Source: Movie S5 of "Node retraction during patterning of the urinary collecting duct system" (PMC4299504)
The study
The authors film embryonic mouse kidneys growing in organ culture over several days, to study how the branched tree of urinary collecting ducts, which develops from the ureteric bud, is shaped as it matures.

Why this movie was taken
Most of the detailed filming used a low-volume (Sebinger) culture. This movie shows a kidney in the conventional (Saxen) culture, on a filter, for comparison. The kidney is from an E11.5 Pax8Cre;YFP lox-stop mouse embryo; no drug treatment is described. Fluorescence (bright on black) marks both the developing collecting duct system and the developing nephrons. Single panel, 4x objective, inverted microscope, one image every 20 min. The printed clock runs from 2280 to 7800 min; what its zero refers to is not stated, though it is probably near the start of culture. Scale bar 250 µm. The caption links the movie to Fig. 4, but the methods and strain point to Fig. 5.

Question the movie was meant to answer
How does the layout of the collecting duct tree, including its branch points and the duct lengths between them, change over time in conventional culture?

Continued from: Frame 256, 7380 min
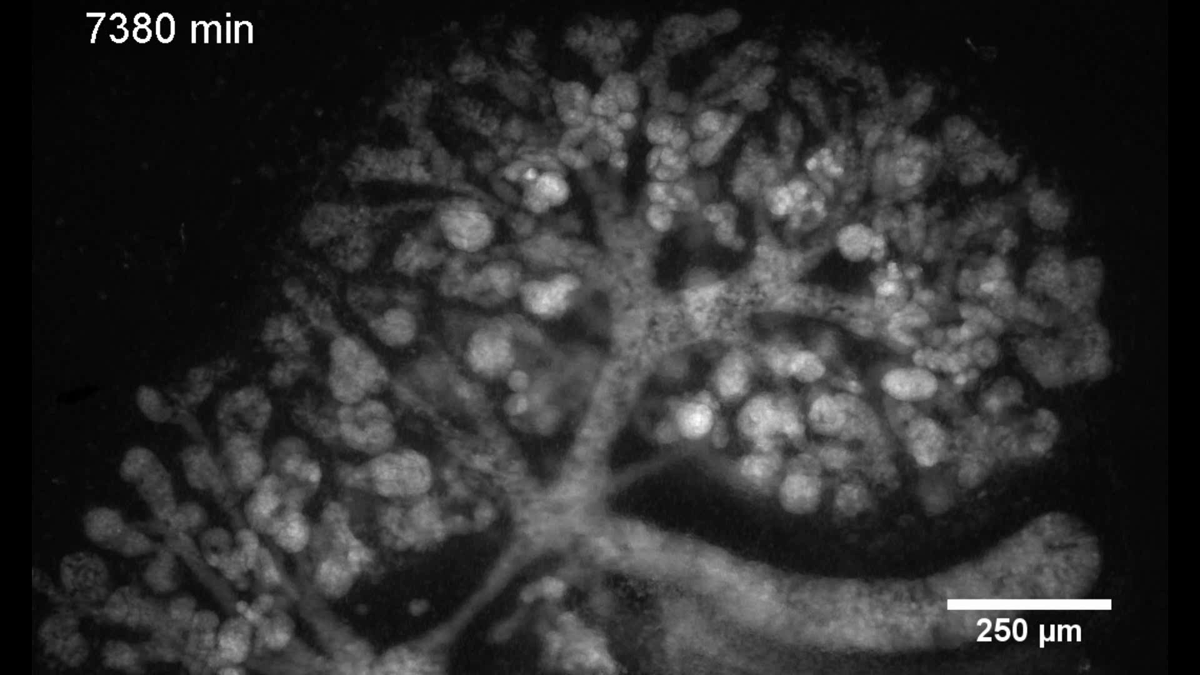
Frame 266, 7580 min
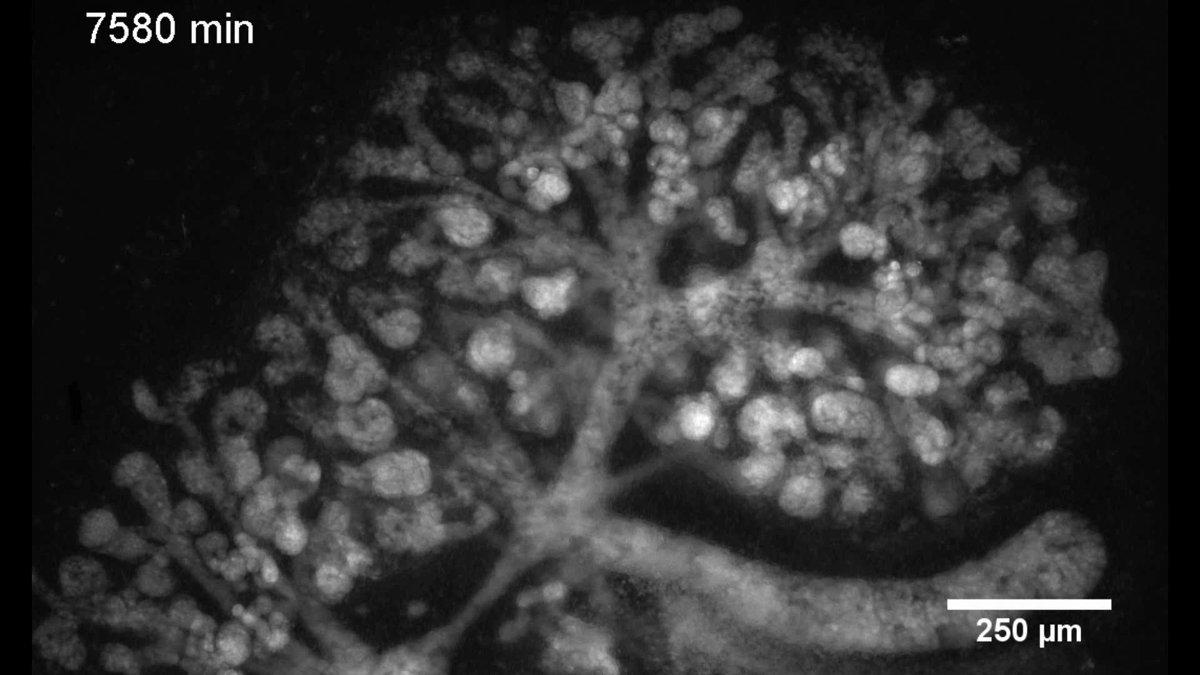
The kidney grows slowly at its margins over these 200 minutes while its long inner ducts keep their lengths. Tips on the flank away from the side duct move roughly 10–15 µm outward, and the twin-lobed tip on the opposite side and the free end of the presumed ureter each move about 10 µm the other way. The trunk's ends stay about 350 µm apart, so this divergence fits growth or spreading of the whole tissue better than drift.

Several nephrons on the far flank show clearer rims around darker centres, and the body beneath the side duct that drew out a curved limb now looks more arch-like. Folded tubules or opening lumens could explain both, but sharper focus also helps. The smooth oval nearby keeps its form.

Dark dashes along the outer side duct line up more closely, modestly favouring a narrow lumen, although similar specks sharpen in the trunk. Neither the side duct nor the lower trunk measurably shortens. The first fork on the duct running away from the ureter may come another 10 µm or so nearer the ureter-end junction, a step too small to be sure of here but in the same direction as before.

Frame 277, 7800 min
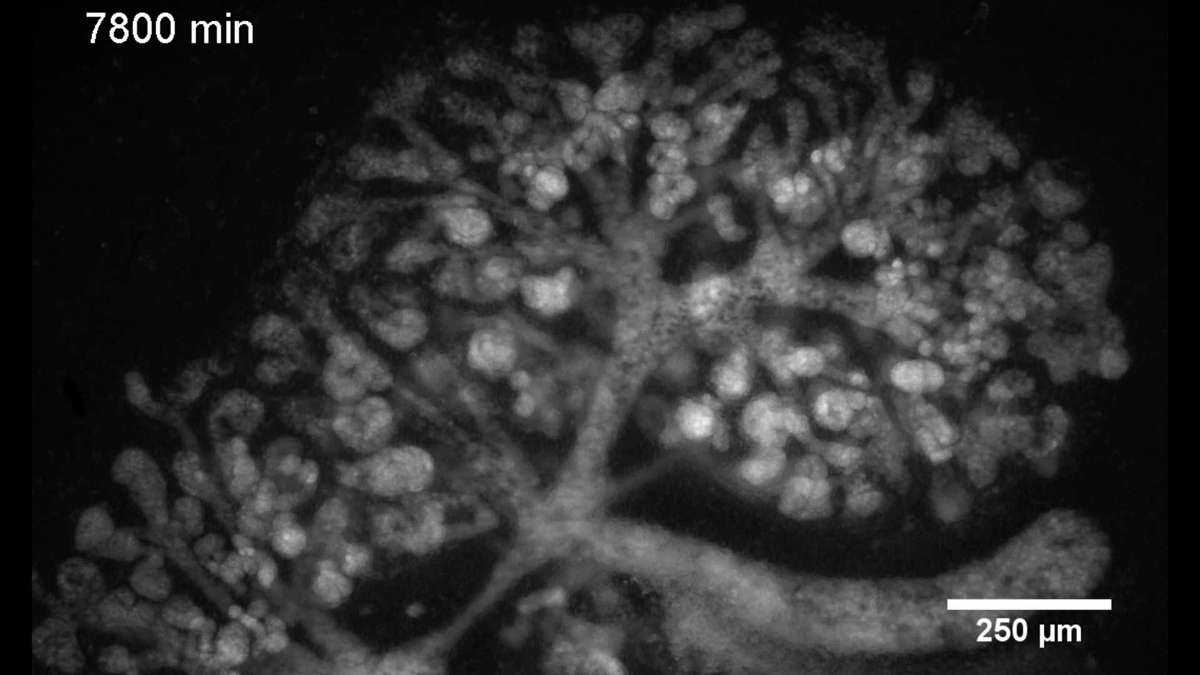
The kidney still grows at its edge while its nephrons go on folding and its short inner segments close up. Over under four hours the twin-lobed tip moves roughly 10–18 µm outward and its lower end rounds into a discrete knob, consistent with proliferating lobes separating. Nearby nephrons share about 5–8 µm of that shift, so part of it is probably tissue spreading. The arch-like body beneath the side duct curls further, leaving a clearer dark gap inside its limb. This fits a bending tubule, though sharper focus helps.

At the ureter end, the gap between the trunk and the ducts on its other side is now a sharp V, narrowing from roughly 50 to 40 µm across just above its base, so trunk, ureter and those ducts radiate from almost one point. Ducts also fan from nearly common points at the upper trunk and at the side duct's far end. Branch points drawing together and absorbing short ducts would produce this; flattening or overlap may contribute. The lower trunk, at about 350–365 µm, and the side duct do not shorten, so the convergence is confined to short segments. No continuous lumen is resolved among the dark specks crowding the side duct.

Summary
Collecting ducts and nephrons build the kidney together: bud tips proliferate and fork, while mesenchyme around them forms nephrons that later join the ducts. The permanent Pax8Cre-driven YFP label shows both lineages, but not their signalling. GDNF/Ret and Wnt9b control are known from other work (PMC4760680, PMC4452498).

At 2280 min the tree already has several orders of branches, with swollen tips and early nephrons. By 4020 min the outer ducts have lengthened and nephrons are rounded or cleft, consistent with vesicles folding toward comma- or S-shaped stages. The uppermost tip forks between 4460 and 4720 min, and a ureter-side tip resolves into two lobes by 5660 min. From 6580 to 7800 min, beaded, looped bodies suggest elongating tubules, while packed lobes and narrow ducts fill the margin.

The inner tree changes slowly until about 5660 min and then reshapes: older forks slide toward the ends of their parent ducts while the lower trunk lengthens.

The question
Largely answered: growth adds outer branches, and the inner layout is also remodelled, mostly late. The first fork on the duct leaving the ureter-end junction away from the ureter stays about 160 µm from that junction from 4020 to 5660 min, then comes to roughly 70 µm by 7800 min, and its daughter ducts become a nearly parallel bundle. A branch opposite the side duct, about 60 µm above it until 5220 min, is level with it by about 6220 min. The bridge between the two ureter-end forks, roughly 80–100 µm long, thickens first; the gap above it narrows from about 85 µm at 6400 min to 40 µm by the end. A fork on the side duct's upper arm also moves inward, perhaps from 150 to 70–90 µm. So Y-shaped branchings become Vs: the shared stalk shortens, and the daughters lengthen and align. Not all ducts shorten: the lower trunk grows from about 210 to 365 µm, mostly after 5660 min, and the side duct measures about 250 µm at 4020 min and 200–215 µm at the end, close to error. Overlap, tilt and flattening limit precision, but independent forks shift the same way for many hours. The study's low-volume culture movies carry marks for the same kind of retracting node, so this is not peculiar to one culture method.

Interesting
1. The presumed ureter widens unevenly: its outer part roughly doubles, from about 50 to 105 µm, its middle grows from about 78 to 100 µm, and its narrow free end becomes a rounded club. The cut end may have sealed and filled with fluid, or the tube may have flattened. The widening is clear, its cause uncertain. Optical sections and puncturing the end would separate these.

2. The duct running from the ureter-end junction toward the lower flank thins from about 45 to 30 µm by 5660 min, while the trunk does not thin. Diverging tissue may stretch it, or its cells may rearrange; labelled cells in other cultured bud trunks shift from staggered to linear as the trunk elongates and narrows (PMC4760680). Moderately confident, since tilt could contribute. Laser cutting would test tension, and sparse membrane labelling would show whether cells stretch or intercalate, both here and at retracting forks.

3. Dark specks multiply in the side duct and at its trunk junction, strikingly by 7800 min. They could be lumen spaces, vacuoles, or cells that escaped recombination. Low confidence about which, because focus changes too. Confocal imaging with apical and collecting-duct markers would distinguish them, and show whether merging branch points contain reorganising lumens.

